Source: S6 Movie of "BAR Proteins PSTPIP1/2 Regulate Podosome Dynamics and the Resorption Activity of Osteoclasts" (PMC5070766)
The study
Osteoclasts are multinucleated bone-digesting cells. On bone-like surfaces their F-actin-rich podosomes pack into belts called sealing zones. The authors deplete membrane-scaffolding F-BAR proteins (PSTPIP1/2) and their partners by siRNA and test what this does to sealing zones and to resorption.

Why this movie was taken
It is the control for a companion movie of osteoclasts depleted of the tyrosine phosphatase PTPN6. The cells are mouse Raw264.7 cells differentiated into osteoclasts with RANKL and plated on a hydroxyapatite-coated surface; the exact control treatment is not stated for this movie. An adenovirus makes them express the mRFP-tagged actin-binding domain of Ezrin, which labels F-actin, including sealing zones (shown in greyscale, brighter means more label). Single panel, live widefield fluorescence, 1 frame per min, 30 frames (about 30 min). No clock or scale bar is printed.

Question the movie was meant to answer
How do the actin-labelled sealing zones of a control osteoclast behave over about half an hour, in size, shape, number and position?

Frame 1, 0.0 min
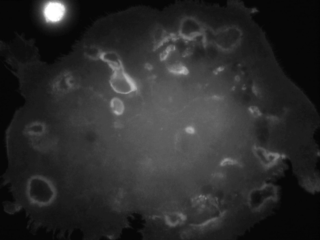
A single, very large osteoclast, formed by RANKL-driven fusion of Raw264.7 cells, is spread over hydroxyapatite and holds many separate F-actin assemblies at once. Each sealing zone is a belt of densely packed podosomes, actin cores that are linked by actin filaments and anchored to mineral through integrins. In resorbing osteoclasts generally, the belt encloses a ruffled membrane that secretes acid and proteases. Podosome cores typically turn over within minutes, so a belt can keep its form, expand, fuse or collapse depending on where actin is added and lost; membrane scaffolds such as PSTPIP1/2 and the phosphatase PTPN6 are candidate regulators. This control should show the normal behaviour.

The Ezrin actin-binding probe shows the assemblies in varied states: closed rings with actin-poor interiors, a bright linked chain of loops, open arcs, and compact patches with little or no lumen. Most lie toward the cell periphery, with a few further in. The small patches could be nascent zones or remnants of collapsing ones, which one frame cannot distinguish. The central haze is probably probe in the thicker cell body, and the spiky margins suggest adhesion or retraction fibres. The intensely labelled round body outside is probably a rounded, strongly expressing cell.

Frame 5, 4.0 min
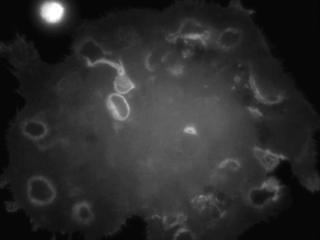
The osteoclast is rebuilding its sealing zones one by one, so growth, stability and disassembly coexist in the same cytoplasm. This suggests that local actin addition and loss, rather than a cell-wide signal, set each belt's fate. The small oval belt below the linked chain expands steadily until it abuts its pear-shaped neighbour, which shrinks while F-actin spreads into its interior. Expansion probably reflects new podosomes forming on the outer side as inner ones dissolve, although individual cores are not resolved here.

Near the lower left margin, a faint patch at 3 min becomes a ring by 4 min, and an arc that is already visible on the right at 1 min lengthens steadily. Meanwhile, patches in the upper interior fade, a chain loop collapses into a single band, and a triangular belt at the right margin fills with F-actin at 4 min. The compact central patch enlarges and deepens a barely visible lumen, so the earlier patches included both growing zones and remnants. The large lower-left ring barely changes, showing that a belt can also hold its form.

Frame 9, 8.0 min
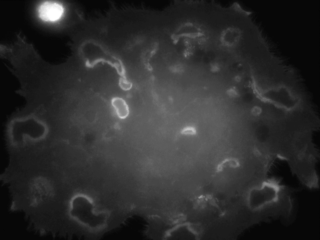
The osteoclast dismantles the large lower-left sealing zone, which had held its form until now, while enlarging its neighbours. F-actin enters its lumen from about 4–5 min, the centre is as bright as the rim by 7 min, and by 8 min only a faint granular patch remains. The belt thus loses its order within about 3 min, probably as podosomes disperse and disassemble.

The two nearby rings expand lopsidedly. Each weakens on one side (around 6 min), and its boundary re-forms farther out, leaving an indented, kidney-like outline. Local podosome assembly outpacing loss on that side would explain this; uneven adhesion to the mineral could hold the indented part back. On patterned glass, sealing-zone expansion stops only along the part of the ring that meets a non-adhesive strip, while the rest keeps expanding (PMC3230604).

The oval belt reverses its growth, shrinking to a thin, intense rim, and the pear-shaped loop dwindles to a small hook. On the right, the arc extends into a nearly closed belt, while the triangular belt that had filled at the margin dissolves. Opposite fates in adjacent zones again favour local control.

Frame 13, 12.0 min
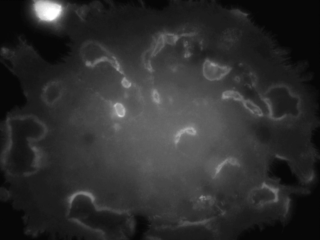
The osteoclast is now mostly building sealing zones, and several of the ambiguous small patches prove to be birthplaces. A diffuse F-actin patch in the upper right interior hollows at 9 min and widens into a half-moon belt by 12 min. This suggests that podosomes cluster first, then assemble at the rim while the core clears. Below it, a patch and a tiny ring elongate toward each other and meet end to end. A faint central streak condenses into a small ring, and another ring appears near the left margin at 11 min.

Growth stays directional: the left and lower-left kidney-shaped belts push out large lobes past their indentations, which largely persist, consistent with locally restrained expansion. Two upper belts extend until they touch at 12 min; whether they fuse is unclear.

Loss continues alongside: the upper right ring disperses into faint granules, and the oval belt keeps contracting. Zone number and position thus change by local birth, growth and loss.

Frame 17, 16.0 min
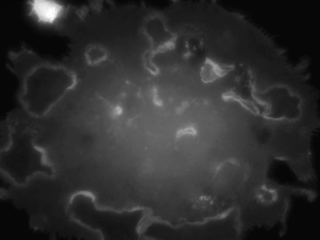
The osteoclast rapidly enlarges a recently formed sealing zone while dismantling the part of the belt beside it. The small left-margin ring stretches at 13 min, widens abruptly by 14 min and closes by 16 min, about three times its original width. Its F-actin is faint and patchy during the fastest widening, then consolidates, as if podosomes assemble ahead of the old rim and pack afterward. As it approaches the left kidney-shaped belt, that belt's upper lobe breaks into granules at 15–16 min while its lower part extends. Competition for actin or adhesion sites could explain this, but so could coincidence.

The original linked chain loses its lower links and survives only as a small upper-left ring. The two upper belts that met at 12 min instead push a new loop toward the margin at 13–15 min and become a second, upper chain.

Elsewhere, the lower-left belt and the bottom arc meet in a thick, striated F-actin band without visibly fusing. The two end-to-end belts on the right become one continuous, narrow structure, which suggests fusion. The oval belt ends as a compact patch, and a thick band starts to cross the half-moon belt at 16 min. The lower right ring fills at 14 min and reopens smaller, so filling does not always mean final collapse.

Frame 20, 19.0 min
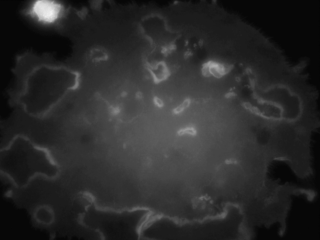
The osteoclast is remodelling existing belts into new ones, extending F-actin at one end while losing it at the other. The large right belt rebuilds its own inner wall: at 17–18 min the upper part of that wall extends as an arm across the lumen while its lower link dissolves, and by 19 min the arm curves down to the lower rim. The fused narrow belt beside it loses its opposite end, which detaches and dims. Asymmetric podosome turnover could thus shift a boundary without the belt sliding as a unit. Similarly, the lower tip of the upper chain curls into a ring as its connecting stalk fades.

Hollowing recurs: one interior patch condenses and opens into a narrow ring by 18–19 min, and a faint patch at the lower-left margin becomes a ring by 18 min. The interior ring that formed around 12 min had broken up at one end and reappears as a shorter ring, so an old zone can also be renewed. The broken kidney-shaped belt re-forms its upper boundary by 18 min, showing that a breach can be repaired.

Loss hits other zones. In the half-moon belt a thick band closes off a small loop while the other half fills, and by 19 min both are squeezed into a dense mass. The lower-left belt's bright lobe fragments at 19 min and the upper-left ring breaks up. The lower right ring dissolves, so its earlier reopening was only a brief reprieve.

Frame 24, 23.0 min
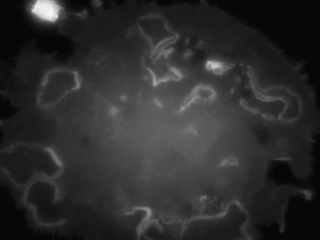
The osteoclast shrinks its left sealing zone by building a new wall inside it. An F-actin band crosses the lumen at 21 min, the old outer rim fades by 22 min, and the new band closes a much smaller belt by 23 min. The belt is thus replaced in place, probably by fresh podosome assembly, rather than pulled inward as a fixed ring.

Growth uses the same local assembly: faint F-actin appears ahead of one narrow interior ring by 20–21 min, then hollows into a wide loop joined to it by 23 min. Its two neighbours lose their lumens and fade, again arguing against a uniform cell-wide signal.

The small lower-left ring opens, lengthens into an S-shaped belt and meets the belt above, so an open rim can precede expansion, not only collapse. In the upper chain, new bands reconnect the two loops where the stalk had faded. Meanwhile, the bottom belt's left arc disassembles at 21–23 min, and the right belt's lower arm breaks into segments.

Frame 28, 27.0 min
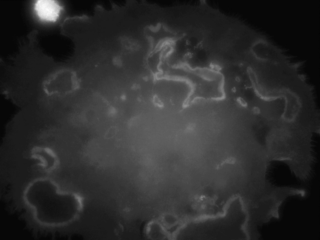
The osteoclast partly merges two sealing zones by opening the boundary between them. The interior loop widens at 24 min and meets the upper chain's lower lobe at 25 min. By 26 min the F-actin has cleared where they touched: the lobe's bottom wall runs on into the loop's near wall, a band extends across the top, and the loop's lumen reaches into part of the former lobe. A thin new wall partitions off the rest of the lobe, and one upper corner still looks open, so the merger is incomplete. Podosomes probably disassemble at the contact while neighbouring belts link up; work on patterned glass likewise proposes local loss of adhesion at the contact (PMC3230604). Contact alone is not enough: the S-shaped lower-left belt touched the zone above, yet closed separately at 24–25 min into a large indented belt. The upper zone meanwhile lost its outer rim and rebuilt as a small crescent, repeating replacement by inner walls.

Elsewhere, the chain's top loop breaks up, the dense mass left by the half-moon belt shrinks, the left zone keeps shrinking, and the right belt narrows as its lower arm breaks into small patches. A new ring appears near the upper right margin at 26–27 min, and small loops replace the bottom belt's lost left arm, so assembly continues alongside loss.

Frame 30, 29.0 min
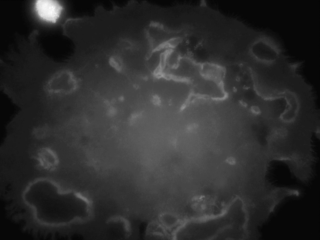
The osteoclast ends the movie still rebuilding its sealing zones, and the partly merged belt is already changing. Its upper wall re-forms farther out at 28 min, then its lower wall loses the curved stretch by 29 min, leaving the lumen open on that side. Podosome loss probably outpaces replacement there; whether this leads to repair, expansion or collapse lies beyond the movie. F-actin in its upper right corner sharpens into a bounded compartment, so fusion does not guarantee one lasting lumen.

Birth continues: the new upper right ring gains a thick rim and clear lumen, a patch in the upper left interior hollows, and an arc forms near the lower margin within about a minute. The lower-left belt pushes its lobe outward while its indentation persists. The small crescent rounds into a compact, partly filled patch, whereas the left zone hardly changes size, having stopped its earlier fast shrinkage.

Over the half-hour, this control cell keeps many zones, but few individual belts hold their size, shape or position. Local actin turnover best explains this; resorption itself was not measured.

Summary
The osteoclast packs podosomes into F-actin belts that, in resorbing cells, seal off the site where acid and proteases act. Over 29 min it keeps many belts going at once but continually rebuilds them. By 8 min the large lower-left ring, stable at first, has filled and dispersed while its neighbours enlarge lopsidedly. From 9 to 12 min several patches hollow into new rings. By 16 min a small left-margin ring has widened about threefold, its F-actin faint and patchy at first, then consolidated. The half-moon belt in the upper right interior fills and collapses into a dense mass from 16 to 19 min. Between 21 and 23 min a new wall crosses the left-margin zone and its old rim fades, leaving a smaller belt. By 26 min an interior loop and the upper chain's lower lobe have partly merged, and their boundary is open again by 29 min. Neighbouring belts often meet opposite fates, so local podosome assembly and loss probably set each belt's course, although individual podosomes and molecular regulators are not resolved.

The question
The control osteoclast keeps multiple sealing zones throughout, but few individual belts hold their size, shape or position. They expand (8, 16 min), shrink (23, 27 min), become indented, open, partly fuse (26 min) and disappear, while new ones form by hollowing (12, 19, 27 min). The total belt area changes less: it rises by roughly 30% to 17 min, falls back by about a fifth by 25 min, then recovers in part. Position shifts mainly by assembly on one side and loss on another, rather than by whole rings sliding: only about one sixth of the belt area still overlaps after 10 min. Two other control cells of the study show similarly low overlap (about 12% and 25%, ten frames apart), whereas in the companion movie the PTPN6-depleted belts largely stay in place (about 60%). That fits a role for PTPN6 in remodelling, but each condition is judged here from one to three cells. The movie answers the behavioural question clearly in qualitative terms, but only partly in quantitative terms: it shows one cell without a scale bar, and some belts reach the field edge. Podosome turnover rates and resorption need other data.

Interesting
First, a granular F-actin cluster above the bottom belt stays in place at 0, 8, 16, 23 and 29 min, while nearby zones are rebuilt. It could mark a mineral defect, an old resorption site or actin-coated vesicles. Its persistence is clear, its identity uncertain. Imaging the mineral, membrane and vesicle markers together would distinguish these.

Second, one wall of the right belt lies beside another granular region. It thins and breaks at about 12–15 min, yet from 16 min it re-forms along nearly the same line; indentations in other belts also persist as their lobes advance. Mineral topography or uneven adhesion may guide podosomes: on patterned glass, non-adhesive strips about 1 µm wide arrest sealing-zone expansion locally (PMC3230604). I am moderately sure of local restraint, less of its cause. Patterned mineral and later pit mapping could test it.

Third, some touching belts merge, whereas the S-shaped belt touches its neighbour and then closes separately (23–29 min). Merging may require podosome loss at the contact, or continuous adhesion between the rings, without which fusion fails on patterned glass (PMC3230604). This is suggestive, from few cases. Faster super-resolution imaging with local actin perturbation at contacts could test it.

